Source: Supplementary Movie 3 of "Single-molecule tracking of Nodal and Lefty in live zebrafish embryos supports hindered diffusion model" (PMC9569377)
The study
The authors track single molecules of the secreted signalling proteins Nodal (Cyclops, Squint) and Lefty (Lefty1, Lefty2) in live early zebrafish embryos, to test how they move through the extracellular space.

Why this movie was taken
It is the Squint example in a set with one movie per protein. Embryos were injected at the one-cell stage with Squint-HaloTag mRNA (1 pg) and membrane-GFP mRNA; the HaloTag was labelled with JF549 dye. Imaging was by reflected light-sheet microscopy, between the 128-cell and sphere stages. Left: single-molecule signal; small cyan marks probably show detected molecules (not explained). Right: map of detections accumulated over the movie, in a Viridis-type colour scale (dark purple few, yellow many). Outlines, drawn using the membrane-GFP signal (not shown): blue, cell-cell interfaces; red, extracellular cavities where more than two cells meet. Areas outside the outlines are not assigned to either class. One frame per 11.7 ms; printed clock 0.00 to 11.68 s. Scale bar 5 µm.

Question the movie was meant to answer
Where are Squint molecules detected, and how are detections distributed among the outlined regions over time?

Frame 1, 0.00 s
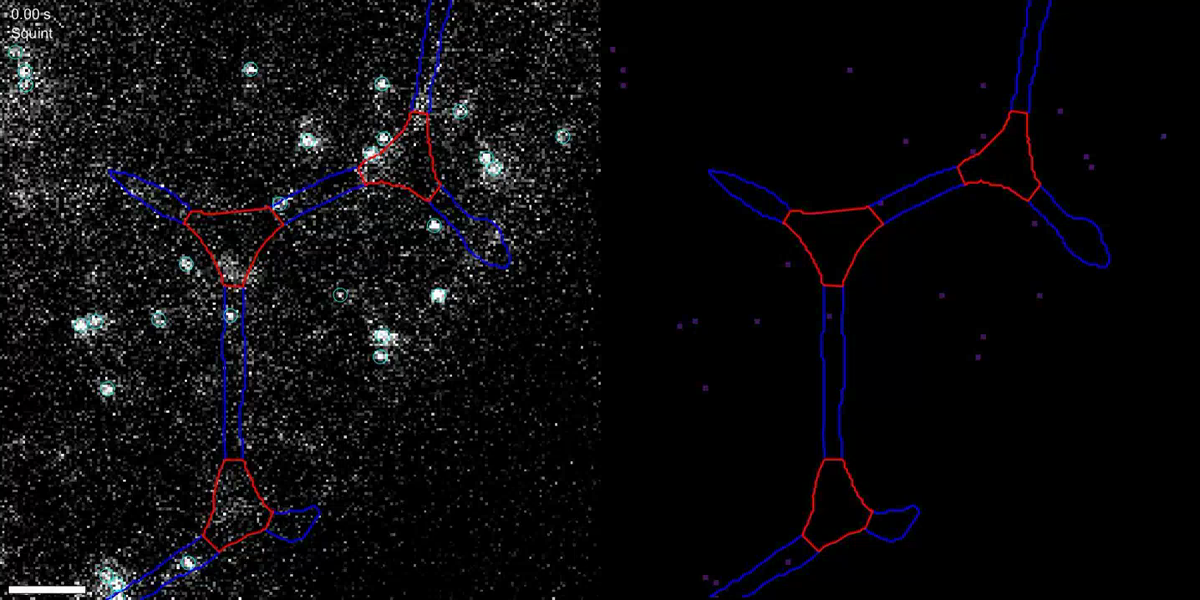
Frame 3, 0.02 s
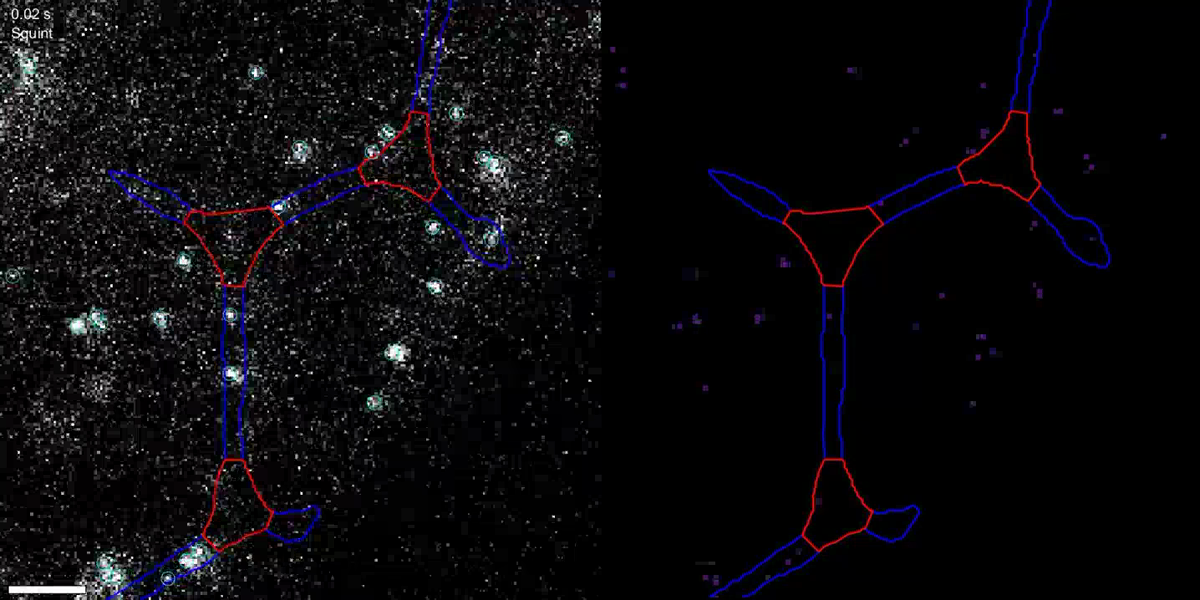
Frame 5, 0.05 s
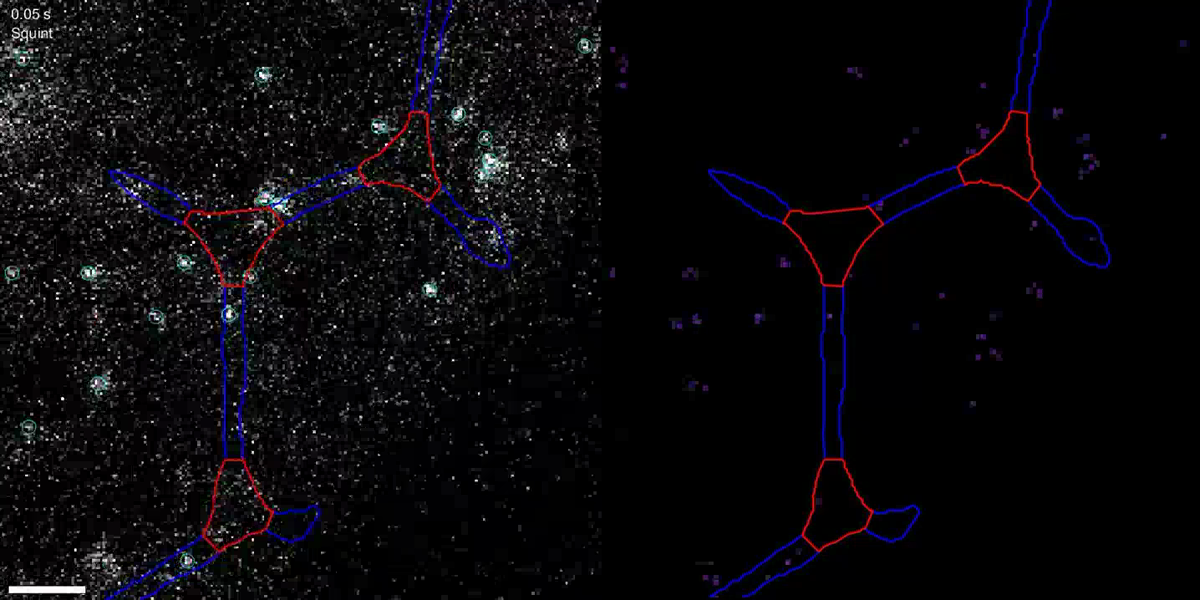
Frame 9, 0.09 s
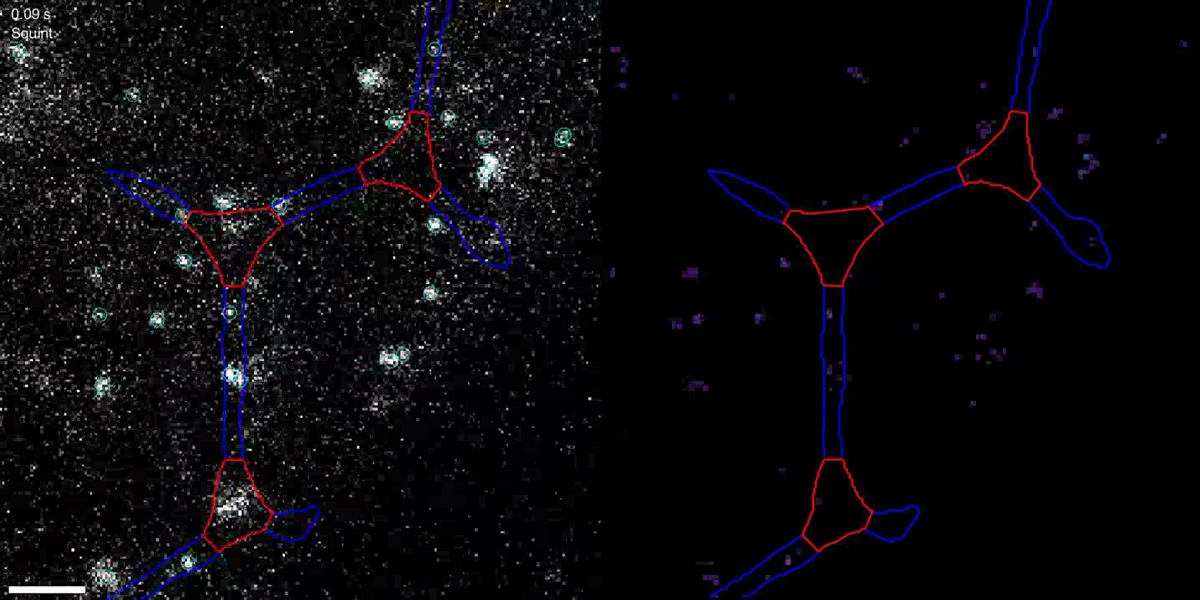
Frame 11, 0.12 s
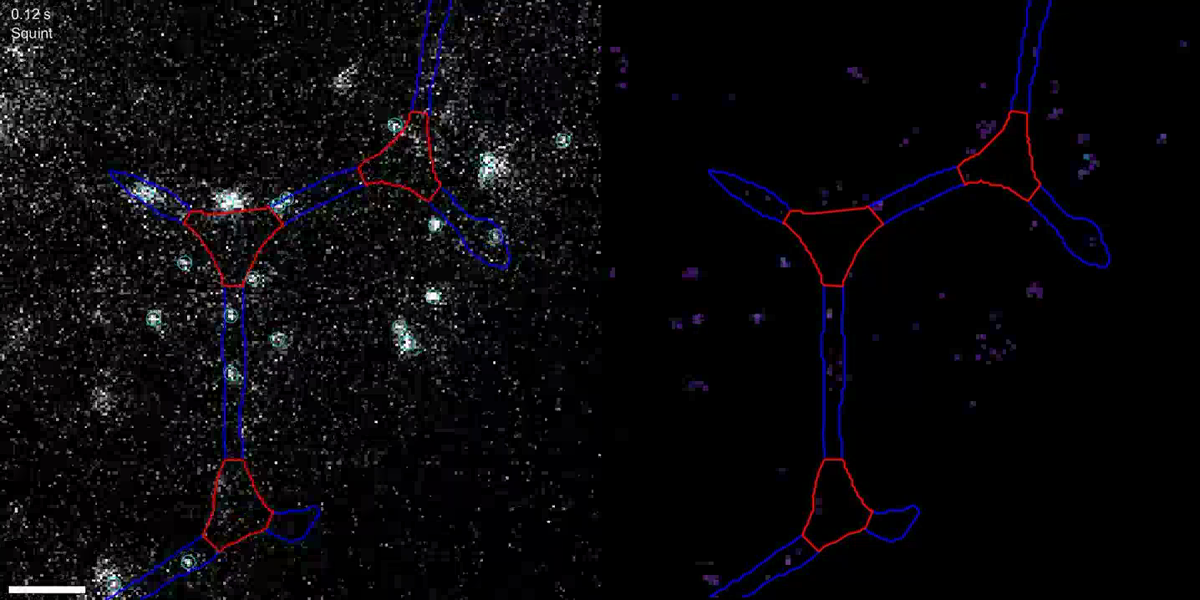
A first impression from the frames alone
Most long contact holds lie within about 2 µm of a cavity mouth, not along the contact middles. Seen: the long interface runs roughly 11 µm, yet its sustained hold (to 2.26 s) and its hot pixels lie near its upper end. The upper-left hold (0.42-1.93 s) is at a junction. The hold below the lower cavity (to 1.27 s) and the late hold at that cavity's corner (10.5-11.07 s) are also near a mouth. The middle of the long interface had only a short stay in the first 0.12 s and brief later visits. The faint hold above the upper cavity (5.3-6.55 s) is an exception. Inference: ligand entering clefts from the fluid may be captured soon after entry, or membranes near three-cell junctions may carry more capture sites. Either would make cavity edges the main binding zones. The number of holds is very small.

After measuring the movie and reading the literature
Holds near cavity mouths fit chance
In one movie four clear Squint holds sit within about 2 µm of where cell contacts open into fluid-filled cavities, but half of all outlined contact area is that close to an opening, so so few holds cannot show a preference.

What came out against the claim comes first. A preference for cavity mouths needs holds from many embryos tested against random positions, a second Squint field, a secreted-HaloTag control and receptor images. None was supplied. The test that could be run, position against random placement in this one movie, did not reach significance by the planned 2 µm cut: 3 of 4 holds inside, expected 2, p=0.30; 3 of 6 with the exceptions, p=0.64; 4 of 7 with the corner hold, p=0.48. The Cyclops movie has 0 of 2 contact hot spots within 2 µm.

The holds themselves are real. Squint spots stay still at the top of the long contact (0-2.25 s, 1.4 µm from the mouth), in the upper-left contact (0.30-1.92 s, 0.5 µm), below the lower cavity (0-1.26 s, 1.3 µm), beside it (0.68-1.33 s, 2.0 µm; not listed by the reader) and on the lower cavity's corner (10.56-11.07 s). They are as wide as single molecules, and two end in one sharp step. Two holds lie far from mouths, at 6.4 and 3.8 µm.

Proximity is mostly geometry: 49% of contact area lies within 2 µm of a mouth because the contacts are short.

Some numbers lean the other way. One hold sits at 2.004 µm, or 1.9 in an earlier map; counting it gives 4 of 4, p about 0.05, chosen after seeing the data, and two holds share a contact about 1 µm apart. By the authors' detection map, hot spots are near mouths in 4 of 5 Squint and 3 of 3 Lefty2 cases, pooled with Cyclops 7 of 10, p about 0.09 (my arithmetic). Since Lefty2 binds little, that leaning suggests traffic near cavities and not Nodal capture.

Contacts as a whole do hold molecules: about 15 times more holds per area than unassigned regions, in line with the paper's higher immobile fraction there.

The mechanisms are untested. Two holds predate frame 1, so no entry was seen. The paper's numbers, with an assumed bound time, suggest fast molecules travel 5-11 µm before binding, slow ones 2-4 µm (inference).

The nearest paper opened is the source itself, which prints this field in Fig 2a and models evenly spaced receptors; I found no analysis of position along contacts. Figs 1, 3, 5, 6 and supplementary figure pages were not viewed, as calls ran out. A short search found no report of capture at mouths.

Conclusion: real holds, positions compatible with chance, in one movie; a weak preference is neither shown nor excluded.

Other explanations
1. Capture soon after entry from the fluid, about 4%. Not tested: two of four clear holds were present at frame 1, so no entry was seen. Inference from the paper's interface values (immobile fraction 35%, fast diffusion about 16 µm²/s, longest residence 11 s for 29% of bound molecules) and a guessed mean bound time of 1-4 s: capture length about 5-11 µm, at least the half-contact (5.4 µm). The slower class (1.2-3 µm²/s) would give about 2-4 µm, so it is not excluded. Internalisation is rare, so there is little sink.
2. More binding sites near three-cell junctions, about 5%. Untested: no receptor image. The paper's homogeneous-receptor model accounts for its own data.
3. More traffic or better visibility near mouths, about 6%. Low-count pixels lean to mouths in Squint, Lefty1 and Lefty2; this would also explain Lefty2.
4. Outline placement. The border is hand-classified; one hold changes side between two of my distance maps (1.9 and 2.004 µm). Affects counts, not the holds.
5. Hot pixels, outline or compression artefacts: excluded for the main holds by spot width and step-off; one tracker hit at a red corner (527, 265) was dropped as an outline artefact.

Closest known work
Nearest, opened: PMC9569377 (source). Same field, same bound molecules; compares interfaces with cavities, not position along an interface. What would be left as new is only the mouth preference, which the counts do not establish.
Opened by keyword: PMC4887204. Squint and Cyclops bind Acvr2b in vivo (Kd 65 and 124 nM) and punctate Cyclops is discussed; nothing on cavity mouths in the passages read.
Not opened, search summaries only (leads): PMC8266389 and PMC9612913 (co-receptor and receptors shape Nodal spread, tissue scale); PMC12315555 (pore-scale simulation of Fgf8a in zebrafish).
Four queries completed; a fifth was refused as calls had run out.

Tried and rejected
Low-threshold detector gave about 63 detections per frame, discarded; the stricter one recovered the visible holds. Clock text gave false tracks, masked. Cyclops and Lefty spot linking was not used (script stopped, and Cyclops detections were excessive); the authors' localisation map was used instead, so other-movie results are hot spots, not timed holds. First geodesic script failed on contacts without a mouth, rebuilt. Lefty2 movie 1 segmentation failed. The hot-spot measure did find visible cases in Squint, Cyclops and Lefty2 contacts. Rise times from the map are distorted by compression and not used as durations. Cyclops cavity hot spots: 3 of 3 within 0.5 µm of the cavity edge (49% of cavity area is within 0.6 µm), but only 1 of 3 within 2 µm of a mouth; too few to use.

